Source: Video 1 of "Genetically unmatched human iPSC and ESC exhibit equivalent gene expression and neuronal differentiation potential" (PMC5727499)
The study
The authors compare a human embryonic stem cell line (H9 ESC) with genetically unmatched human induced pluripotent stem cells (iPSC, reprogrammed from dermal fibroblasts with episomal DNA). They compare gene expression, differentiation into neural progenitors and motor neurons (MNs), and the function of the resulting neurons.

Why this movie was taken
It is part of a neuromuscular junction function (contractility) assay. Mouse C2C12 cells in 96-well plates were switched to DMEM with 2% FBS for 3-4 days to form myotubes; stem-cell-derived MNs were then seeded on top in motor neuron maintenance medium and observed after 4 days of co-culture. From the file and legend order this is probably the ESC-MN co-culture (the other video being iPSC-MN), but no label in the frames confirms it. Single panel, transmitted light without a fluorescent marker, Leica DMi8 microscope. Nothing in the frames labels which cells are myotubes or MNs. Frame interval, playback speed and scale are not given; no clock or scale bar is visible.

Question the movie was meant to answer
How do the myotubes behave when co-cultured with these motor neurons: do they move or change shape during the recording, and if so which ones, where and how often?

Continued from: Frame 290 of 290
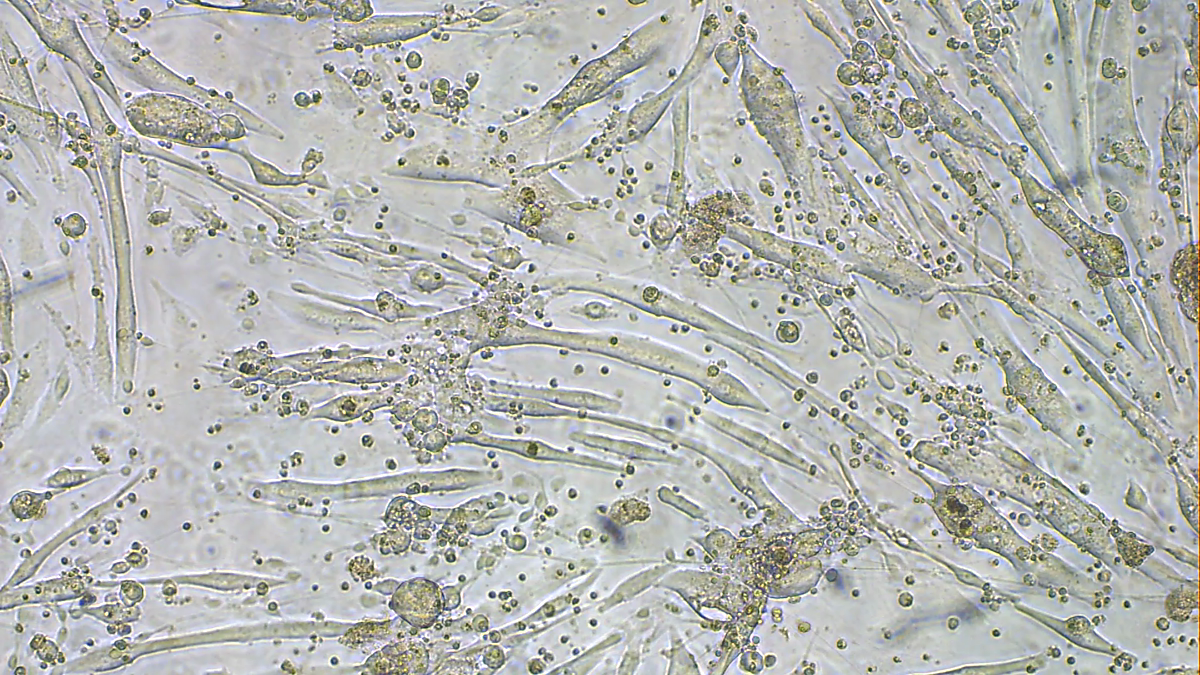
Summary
In this co-culture, a firing motor neuron would release acetylcholine, depolarise a myotube and trigger calcium release from the sarcoplasmic reticulum, so that myosin shortens the fibre until calcium is pumped back. Myotubes can also run this cycle without nerve; C2C12 is known to contract spontaneously (PMC12108711). Several separate myotubes contracted here, while many stayed still. Two sites beat throughout: a pair of granular segments on the crowded side (22 beats, about 14 frames apart, quickening to 10 to 12 between about frames 157 and 212, then slowing back), and a granular myotube beside the large round cell (24 beats, about 12 frames apart). The central myotube twitched seven times, starting at frames 58, 105, 151, 182, 211, 235 and 265. A swollen crowded-side myotube shortened at 187, 239 and 268, a sparse-edge fibre pulled near 42, 222 and 274, and a spindle-shaped myotube at the vacuole-rich cluster contracted once, strongly, at 278. Each movement was abrupt and reversed within a few frames to about ten, apart from a slow tail after the strongest. Without a known frame interval or scale I cannot give rates in seconds or sizes in micrometres.

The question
Yes, the myotubes move: at least six sites contract repeatedly or strongly, and a seventh, a fibre entering the crowded side from the edge of the field, bows once near frame 224. The central myotube draws the vacuole-rich cluster and its own shaft toward its broad end by about a tenth of its width, while its far tip stays anchored; touching fibres are tugged slightly. Frequency ranges from one event to 24 in 290 frames, so each fibre or connected pair keeps its own schedule. Other myotubes, including the isolated one below the cluster, did not shorten visibly. The movie does not show that motor neurons caused the contractions, nor identify which cells are neurons. The companion recording of the other co-culture also shows several sites with separate timing, but it is not a muscle-only control.

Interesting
First, different sites kept different rhythms at the same time, so there is no single pacemaker for the culture. I am confident of this. Separate neurons or separate muscle pacemakers could explain it. Simultaneous calcium imaging of axons and myotubes, with acetylcholine-receptor block by tubocurarine and muscle-only wells, would separate them.

Second, two crowded-side segments lying in line shortened together, within about a frame, on all 22 beats. They are probably one long fibre, electrically coupled, or share an input. I am confident of the synchrony, but not its cause. Membrane staining to trace the fibre, dye transfer and gap-junction block would test these explanations.

Third, the swollen crowded-side myotube contracted three to five frames after the central one on all three of its events, although four central twitches had no follower. A shared neuron with unreliable transmission could do this, as could chance. My confidence is low with three events. Longer, timed recordings and optogenetic stimulation of single neurons would show whether the order is reproducible and nerve-driven.

